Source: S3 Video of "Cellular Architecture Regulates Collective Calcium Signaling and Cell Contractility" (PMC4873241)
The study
The authors grow human umbilical vein endothelial cells (HUVEC) in different arrangements (isolated cells, monolayers, self-assembled capillary-like networks and micropatterned networks), stimulate them with histamine, and combine calcium imaging with computational modelling to ask whether the way cells are arranged matters for their response.

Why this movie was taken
It is the recording for the self-assembled capillary-like networks, which HUVEC form after seeding on gelled Matrigel. Cells were loaded with the calcium dye Fluo-3/AM (shown in grey, brighter when cytosolic calcium rises) and treated with 5 μM histamine; no inhibitor is mentioned for this movie. It is a single panel of epifluorescence images, 1 frame per second for 250 s, with a field of view of 860 by 688 μm (about 1.8 μm per pixel). There is no printed clock or scale bar in the frames seen, and the exact frame of histamine addition is not stated.

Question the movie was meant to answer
Does cytosolic calcium change in cells of a capillary-like network given histamine, and if so, in which cells, when, and with what time course?

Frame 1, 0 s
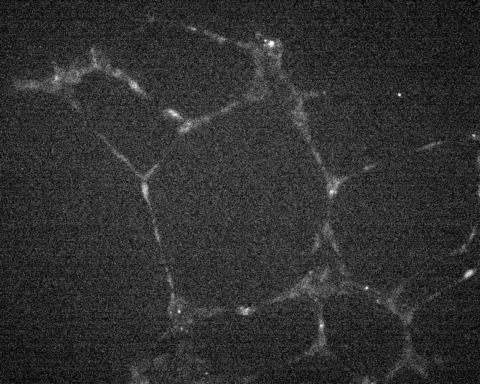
These endothelial cells have pulled themselves into a capillary-like network on Matrigel: elongated cells joined end to end form thin cords, several cells gather at the branch points, and cell-free gel fills the meshes, the central one roughly 300-400 μm across. Most cells therefore probably touch only a few neighbours, unlike cells in a monolayer.

In HUVEC generally, histamine binds H1 receptors, which act through Gq and phospholipase C to make IP3. IP3 opens channels in the endoplasmic reticulum and calcium floods the cytosol; entry across the plasma membrane can prolong the rise, while SERCA and plasma-membrane pumps bring it down. In vessels this signal drives nitric oxide production, von Willebrand factor release and junction loosening. Gap junctions or released ATP could also pass signals along a cord, so the experiment asks whether network cells respond together, in sequence or independently.

At this moment the network looks close to rest: Fluo-3 is dim along most cords and nodes, consistent with low cytosolic calcium. A few cell bodies and small spots are brighter, but Fluo-3 is not ratiometric, so these could be thicker, rounded or dye-rich cells, debris, or cells with raised calcium. One frame cannot separate these, nor show whether histamine has arrived.

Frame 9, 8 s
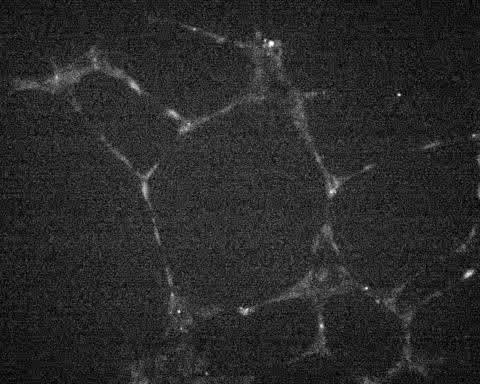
The network stays at rest over these 8 s: no cell, cord or branch point shows a Fluo-3 rise that stands out from frame-to-frame noise, and nothing travels from one cell to the next. Cytosolic calcium is therefore probably being held low and steady, with pumps balancing any small leak from the endoplasmic reticulum or across the membrane. The cell-free gel darkens slightly along with the cells, so that small shift is not a calcium fall.

The cell bodies and spots that were bright at the start keep nearly the same brightness. This makes a brief calcium spike in them unlikely and favours thickness, dye loading or debris, though a sustained high calcium level is still possible.

Either histamine has not yet reached the cells, or it has and they are still in the lag before IP3 triggers release; the frames cannot tell which. In either case, this stretch serves as a baseline for judging later rises.

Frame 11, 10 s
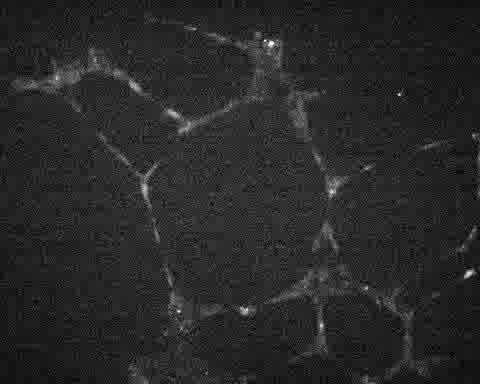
The network cells still show no calcium response: over these 2 s no cell body, cord or branch point gains Fluo-3 signal that stands out from the gel, and no rise passes between neighbours. The brighter cells along the cords and at the branch points hold their brightness, so their cytosolic calcium is probably still at its resting balance of leak and pumping.

Thin cords and the dim cells at the lower branch points look patchier and in places broken, but the empty gel turns blocky at the same moment. This is video compression, not cells retracting or losing calcium, and it could hide a very small rise in the dimmest cells.

A large, synchronous release from the endoplasmic reticulum can be ruled out so far. Whether histamine has reached the cells remains unknown.

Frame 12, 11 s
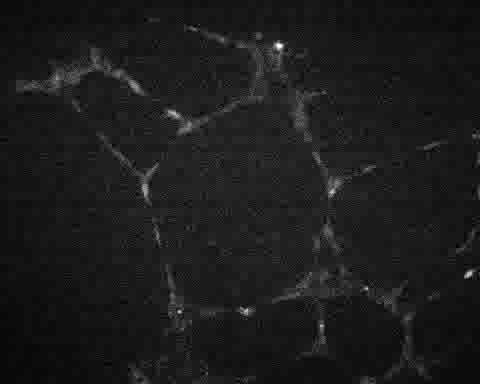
The attached cells still show no calcium response: no cord or branch point gains Fluo-3 signal between 10 and 11 s. The whole field darkens, empty gel included, so the dimmer, more broken cords do not show a calcium fall.

What changes is probably the fluid above the cells. The brightest spot at the upper branch point now sits about 15 μm from its previous place, while the cords around it stay put, and a small bright speck over the empty gel to the right has gone. That is too fast for endothelial crawling, and it suggests loose debris or rounded, poorly attached cells carried by flow. One spot fading as a neighbour brightens is possible but less likely. This supports the debris explanation for these two spots only, since the others along the cords stay in place.

Adding histamine could stir the medium and change the light this way, but that is a guess. If so, IP3-driven release should follow within seconds to tens of seconds.

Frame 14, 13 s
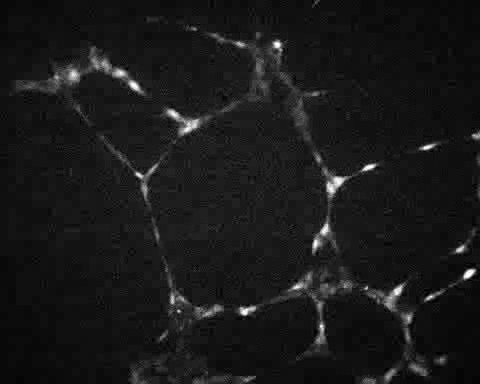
Network cells have begun to respond: within about 2 s, cytosolic calcium rises in many of them while the gel stays dark, so this is a real Fluo-3 rise. Two compact spindle cells light up first, at 12 s, one on the right-hand cord and one near the right edge, roughly 260 μm apart. By 13 s cells along the right and lower cords, at several branch points and at the upper left have joined them.

The upper-left cells lie over 400 μm from either first cell. Calcium waves along patterned HUVEC chains travel at about 17 μm/s (PMC3531288), so none could cover that distance in 1 s. Histamine has therefore probably reached most cells directly, each releasing endoplasmic reticulum calcium through IP3 after its own short lag. Compression may hide weaker, earlier rises, and local coupling between neighbours remains possible.

The response is uneven: the upper branch point and the cord below it on the right remain comparatively dim, perhaps through later histamine arrival, fewer receptors or longer lags.

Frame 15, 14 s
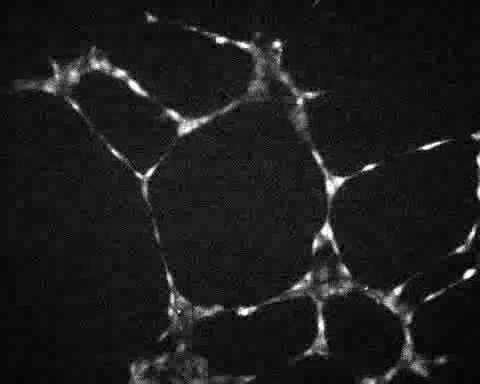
The calcium response is still recruiting cells, and in this second it spreads through most of the network. Fluo-3 rises in cells at the far end of the top cord, at the side branch on the upper right, along the right edge, and in the stalk and branch point at the bottom right, while the gel stays dark. These newcomers are scattered rather than lined up behind one front, which supports histamine reaching each cell directly, with differing lags before IP3 opens the endoplasmic reticulum channels.

Early responders such as the right-hand spindle cell stay bright with little further gain, so their release is probably near its peak, though the image may be saturating.

Below the right-hand branch point, a thin strand and the cell at its foot brighten beside an already active cell. Calcium filling a process, local coupling or independent release all fit, and compression blurs the order.

The cord below the upper branch point is now partly brighter, favouring delay over unresponsiveness there. The upper branch point itself still lags.

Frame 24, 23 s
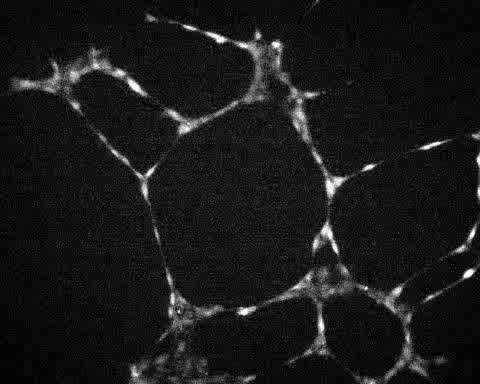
Recruitment is essentially complete, and the network has already begun to lower its calcium. The laggards, the upper branch point and the cord below it on the right, gain Fluo-3 signal by 16 s, so most visible cells join within about 4 s of the first spindle cells. Those cells were delayed, not unresponsive. A few cells are slower still: the cell body just below the middle-left junction keeps brightening until about 23 s. Such delays cannot separate later histamine arrival from slower IP3 build-up or a signal from neighbours.

The response peaks at about 16-17 s. By 23 s the typical cell has lost nearly a fifth of its rise above the gel, and the outermost upper-left cells and the cord below the upper branch point more than a quarter, with no second wave or repeated spiking. SERCA and plasma-membrane pumps have probably started to outpace endoplasmic reticulum release and calcium entry, although bleaching could contribute. The brightest cells are at the camera or display limit, so their fall may be hidden.

Thin processes linking cells at the lower right look more continuous at 23 s, but the image sharpens then, so they are not new growth.

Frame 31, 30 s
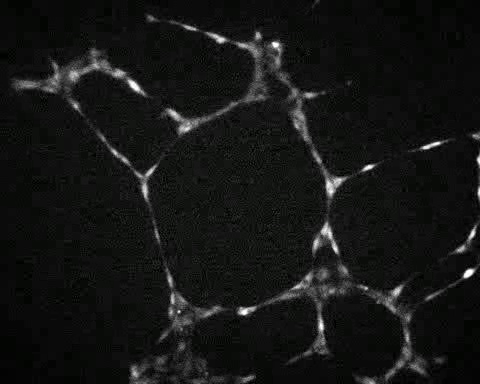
The network continues to bring its calcium down: from 23 to 30 s the typical cell drops from about four-fifths to three-fifths of its rise in Fluo-3, with no fresh spike and no decline travelling from cell to cell. The fall is clearest in the broad upper branch point, the cord below it on the right, the cord running to the left-hand junction, and the lower branch points. The gel dims only slightly and the cells lose signal relative to it, so recovery is real, though bleaching could add to it.

SERCA and plasma-membrane pumps are probably outpacing endoplasmic reticulum release and calcium entry. The fall is far slower than the rise, and these cells remain above baseline, so some release or entry probably continues.

Compact spindle cells along the cords dim least. They may hold calcium longer, but thickness or saturation could hide an equal fall. Thin links at the upper left and lower right drop from view while the cells they join stay put, so this is lost signal, not retraction.

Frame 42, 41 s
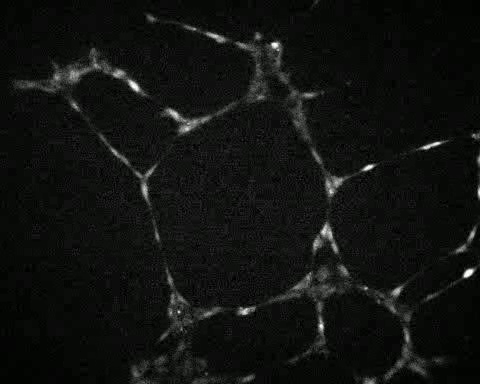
The network keeps lowering its cytosolic calcium, slowly and without interruption: from 30 to 41 s Fluo-3 fades step by step, and no cell spikes again or passes a rise to a neighbour. The gel hardly changes, so a drift in light explains little of this, though dye bleaching could still contribute. SERCA and plasma-membrane pumps are probably still gaining on a weakening IP3-driven release, with residual release or calcium entry making the fall gradual.

The upper branch point and the cord below it on the right, among the last to respond, now fade most clearly, along with the lower branch points. Recovery therefore does not simply repeat the order of recruitment, which suggests that each cell's own release and clearance set its time course. The compact spindle cells on the right still change least, and the doubt about thickness or saturation remains.

Thin links at the upper left and lower right are visible again, confirming that they had not retracted.

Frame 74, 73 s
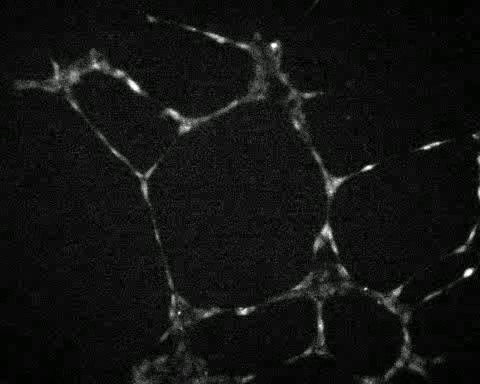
The network's recovery levels off, and single cells begin to release calcium again out of step. From 41 to 73 s the typical cell keeps about a third of its first rise, and most remain brighter than before the response. Continued low IP3-driven release, calcium entry, or both probably now almost match SERCA and plasma-membrane pumping. Without an inhibitor or calcium-free medium, the movie cannot separate these sources.

On this plateau the strand below the right-hand branch point brightens around 45-48 s, the right-hand branch point itself at 55-58 s, a cell-sized segment in the cord below the upper branch point at 61-65 s, and the crest of the upper-left arch at 63-67 s. The cord segment is the clearest, regaining over half of its first rise while adjoining cells show no matching rise. These sites are mostly far apart and no rise passes across the network, so separate second releases fit better than a returning wave; a focus shift could explain any single one.

The lower-left branch point also creeps about 2.5 μm toward the cell mass below it while several other branch points stay put. Actomyosin tension, which calcium can raise in endothelium, is a possible cause, but it is a guess here.

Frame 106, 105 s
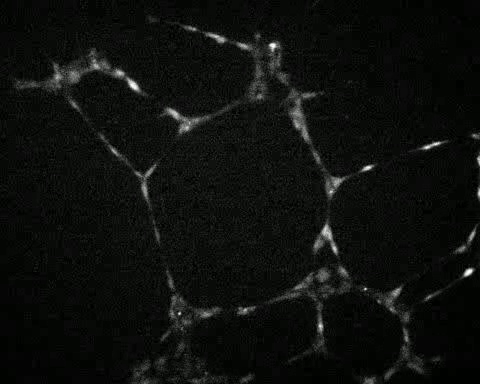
More cells take turns releasing calcium, so the network's average hardly falls although single cells rise and recover. Around 75-90 s the foot of the lower-middle stalk, a cell on the top cord, the base of the upper branch point and the lower-left cluster each gain Fluo-3 signal and then ease, while the right-hand branch point and the arch crest lose theirs. Pumps are probably clearing each release as others begin.

The cord below the upper branch point on the right dims between its first and second late rises, then brightens again from about 90 s. Segments on either side, 20-30 μm away, follow at about 99-101 s, so by 105 s a longer stretch is bright, though the gel does not brighten. A fresh, IP3-driven release now looks likelier than a focus shift, and with the earlier rise it hints at slow oscillation. One long cell, or local coupling between neighbours, could explain the staggered start.

A rounded cell body in the lower-middle branch point rises from about 98 s, roughly as strongly as in its first response. It lies over 250 μm away and no rise travels between the two sites, so no network-wide wave follows.

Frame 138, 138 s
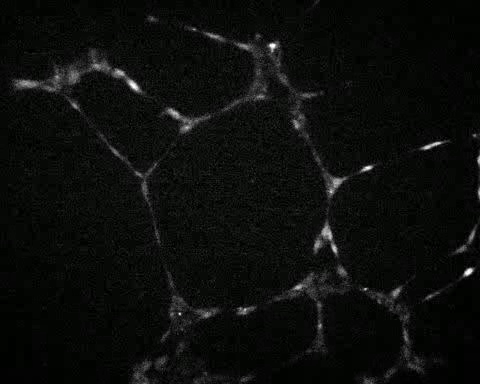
The cells are now raising and lowering calcium independently while the network drifts toward rest. The second late rise in the cord below the upper branch point on the right ends along most of its length: Fluo-3 is still high at 110 s, fades from about 116 s and is low by 138 s except in one segment that stays raised. A rise and fall over some tens of seconds strengthens the case for a fresh IP3-driven release cleared by SERCA and plasma-membrane pumps. Two unequal rises suggest oscillation but do not establish a regular rhythm.

Meanwhile a cell in the mass at the lower left fires strongly from about 111 s and has largely recovered by 130 s, and the far end of the top cord does the same around 120-133 s. The outermost cell at the upper left brightens gradually from about 121 s and is clearly brighter by 138 s. These sites lie hundreds of μm apart and no rise travels between them, so each probably responds on its own, though a focus shift is possible in any one.

The rounded cell body at the lower-middle branch point fades again. A thin link becomes visible between the two left-hand junctions by 133 s, probably an existing process rising above noise and compression rather than new growth.

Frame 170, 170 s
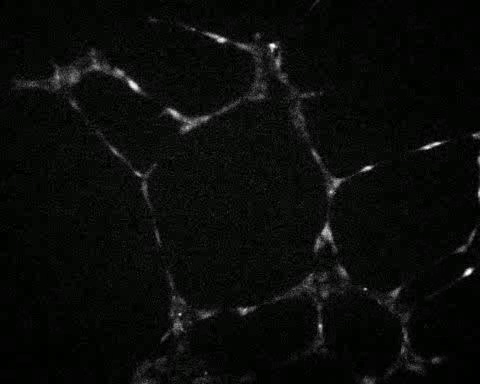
Single cells keep firing and recovering in turn while the rest of the network stays low or drifts down slightly. The outermost upper-left cell stays high until about 145 s, then loses Fluo-3 signal and is dim by 170 s. This completes a rise and fall that makes a calcium transient likelier than a focus shift.

A cell midway along the lower cord brightens from about 148 s, peaks near 155 s and has faded by 170 s. A cell on the top cord brightens from about 157 s and is roughly half recovered at 170 s. These two cells lie roughly 490 μm apart with no rise travelling between them, so each probably releases endoplasmic reticulum calcium through its own IP3 cycle, followed by pump clearance. The cell just above the right-hand branch point peaks near 163 s, and the strand right of the upper branch point rises strongly to a peak near 167 s; local coupling there cannot be excluded.

The lower-left branch point has now crept about 5 μm from its place before the response, still while others barely move, which favours slow local tension over drift of the whole field. The thin link between the left-hand junctions drops from view while its ends stay nearly in place, again suggesting lost signal rather than retraction.

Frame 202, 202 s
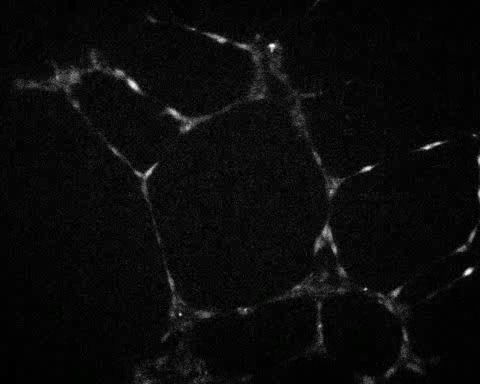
Individual cells are still firing and recovering out of step while the network's average calcium stays low. The top-cord cell loses much of its peak by 202 s, and the midway lower-cord cell settles to a dimmer level. The strand right of the upper branch point also fades, as pumps probably clear each release.

New rises replace them, some in nearby cells within seconds of each other. The right-hand branch point fires from about 183 s. The thin strand below it and the left edge of the lower-middle branch point brighten together from about 188 s, peak at 192 s, then ease. At the lower left, a cell at the top edge of the branch point brightens from about 184 s and the next cell up the left cord follows at about 190 s, some 36 μm away. That is slower than the roughly 17 μm/s of stimulated HUVEC chains (PMC3531288), so a local hand-on is possible but not shown. The short arm of the middle-left junction brightens gradually from about 191 s and is clearest at 202 s. The thin link extending from this arm reappears at 191-197 s, so its visibility may partly track calcium in that cell's process.

No wave crosses the network. This scatter favours separate IP3-driven cycles with, at most, local coupling, and histamine is probably still acting.

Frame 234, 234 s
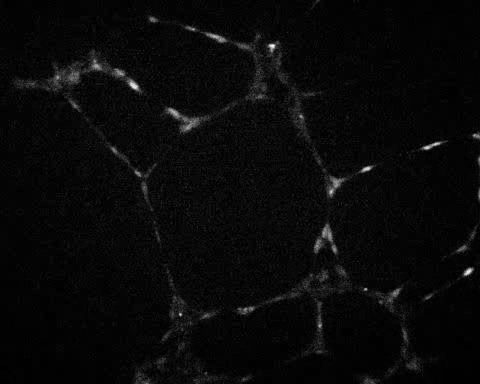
The cells keep cycling calcium out of step, with earlier rises ending as new ones start. The middle-left junction's short arm stays bright through 207 s, then loses Fluo-3 signal to become dim by 218 s, and the lower end of the left cord fades by about 213 s. Pumps are probably clearing both releases.

At the upper left, the cell at the top of the diagonal cord brightens around 201-210 s, the edge of the outer cell group has a brief rise around 211-223 s, and the crest of the neighbouring arch brightens from about 216 s, peaks near 229 s and is still raised at 234 s. Their closeness and succession leave local coupling possible. The rounded cell body in the lower-middle branch point fires again, from about 208 s with a peak at 212 s, and eases by 234 s. It lies hundreds of μm away with no rise travelling between, about 105 s after its previous peak. This again favours each cell's own IP3-driven release, though slight focus shifts could contribute.

The thin link from the middle-left arm is still visible at 223 s, after the arm has dimmed, which weakens the suggestion that its visibility tracks that cell's calcium.

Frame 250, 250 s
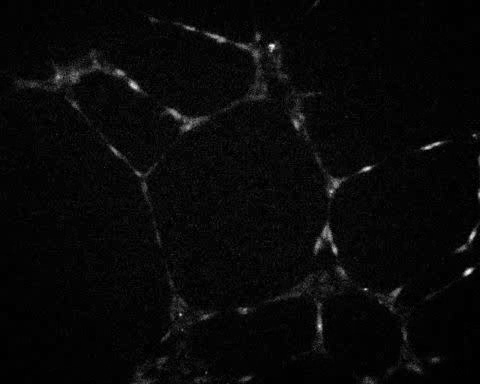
The network ends the recording still cycling calcium cell by cell. The lower-middle stalk brightens from about 235 s and a cell on the top cord climbs to a peak near 242 s; both are still raised at the end. At the right edge, a curved cell brightens from about 243 s and stays bright to 250 s. At nearly the same time, part of the cord below the upper branch point on the right brightens for a third time after its first response. The last two lie roughly 370 μm apart and the spindle cells between them show no passing rise, so shared timing is probably chance and each runs its own IP3-driven release. The long gap since that cord's previous rise argues against a regular rhythm there, though the latest patch may be a different cell.

Other releases are being cleared: the arch-crest cell and the rounded body at the lower-middle branch point dim, and the inner segment of the lower-right cord fires at about 233 s and fades again. About half of the cells are now dimmer than before the response, so dye loss or bleaching probably adds to pump clearance.

Overall, this movie shows near-synchronous recruitment within a few seconds, recovery over tens of seconds, then scattered asynchronous transients. Direct histamine action on each cell fits best, but without a coupling inhibitor, local communication remains untested.

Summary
Endothelial cells joined into cords on Matrigel keep cytosolic calcium low by balancing leak with pumping. In HUVEC generally, histamine acts through H1 receptors, Gq and phospholipase C to make IP3, which opens endoplasmic reticulum calcium channels; the movie shows only the calcium outcome.

The network stayed at rest until about 11 s, when loose material moved and the light shifted, perhaps as histamine entered. Two spindle cells on the right raised calcium at 12 s, widely separated cells joined by 13 s, and the upper branch point and adjoining cord followed by 16 s. The response peaked at 16-17 s, lost nearly a fifth by 23 s and settled at about a third of its rise from 41 s to beyond 73 s, probably as SERCA and plasma-membrane pumps outpaced weakening release; dye bleaching may add to the fall. From about 45 s to the end, single cells rose and recovered out of step, probably through their own IP3-driven releases. The cords kept their connections, but the lower-left branch point crept about 6 μm while others barely moved.

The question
Yes, calcium changes: most visible cells, in cords and at branch points alike, respond. The movie answers this clearly for the first rise and partly for the rest. Frames at 0-11 s give the baseline; 12-16 s show recruitment within about 4 s; 17-41 s show the fall; 45-250 s show scattered later transients in most of the network, such as the lower-left cell at 115 s, the outer upper-left cell at 138 s and the right-hand branch point at 186 s. Histamine as the cause is probable, but its addition is not timed and there is no vehicle control with calcium imaging, so true latency is unknown. Compression, clipping in the brightest cells and single-wavelength Fluo-3 prevent exact amplitudes. In the companion isolated-cell and monolayer movies the first rise is just as abrupt, so it does not need a network.

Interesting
1. Late transients at least 30% as large as the first rise occur at about 63% of the network sites measured, but at only about 2% of cells in the companion isolated-cell and monolayer movies. Network arrangement, or the Matrigel it needs, may favour repeated IP3-driven release. In HeLa cells, higher density favours oscillation through fuller calcium stores (PMC4580325), but the monolayer here does not oscillate, so density alone is unlikely to explain it. Confidence is moderate, with one recording each and sites that are not all separate cells. Isolated cells and monolayers on Matrigel, across histamine doses, would test this.

2. Some neighbours fired within seconds of each other, as near the right-hand branch point and up the lower end of the left cord at 183-192 s. Yet sites 45-150 μm apart are on average no more correlated than sites over 300 μm apart. Coupling, if any, is occasional and local. Confidence is low. Repeat with gap-junction blockers or apyrase, or uncage IP3 in one cell.

3. The lower-left branch point's creep began around 40-50 s, after the calcium rise. In the companion movies, a network given histamine shifted by several μm and its cells rounded up, while the buffer control moved about 0.4 μm. Calcium-driven actomyosin contraction may therefore pull the cords. Confidence is moderate for movement and low for the cause. Myosin inhibition or calcium chelation, with simultaneous calcium and brightfield imaging, would test it.

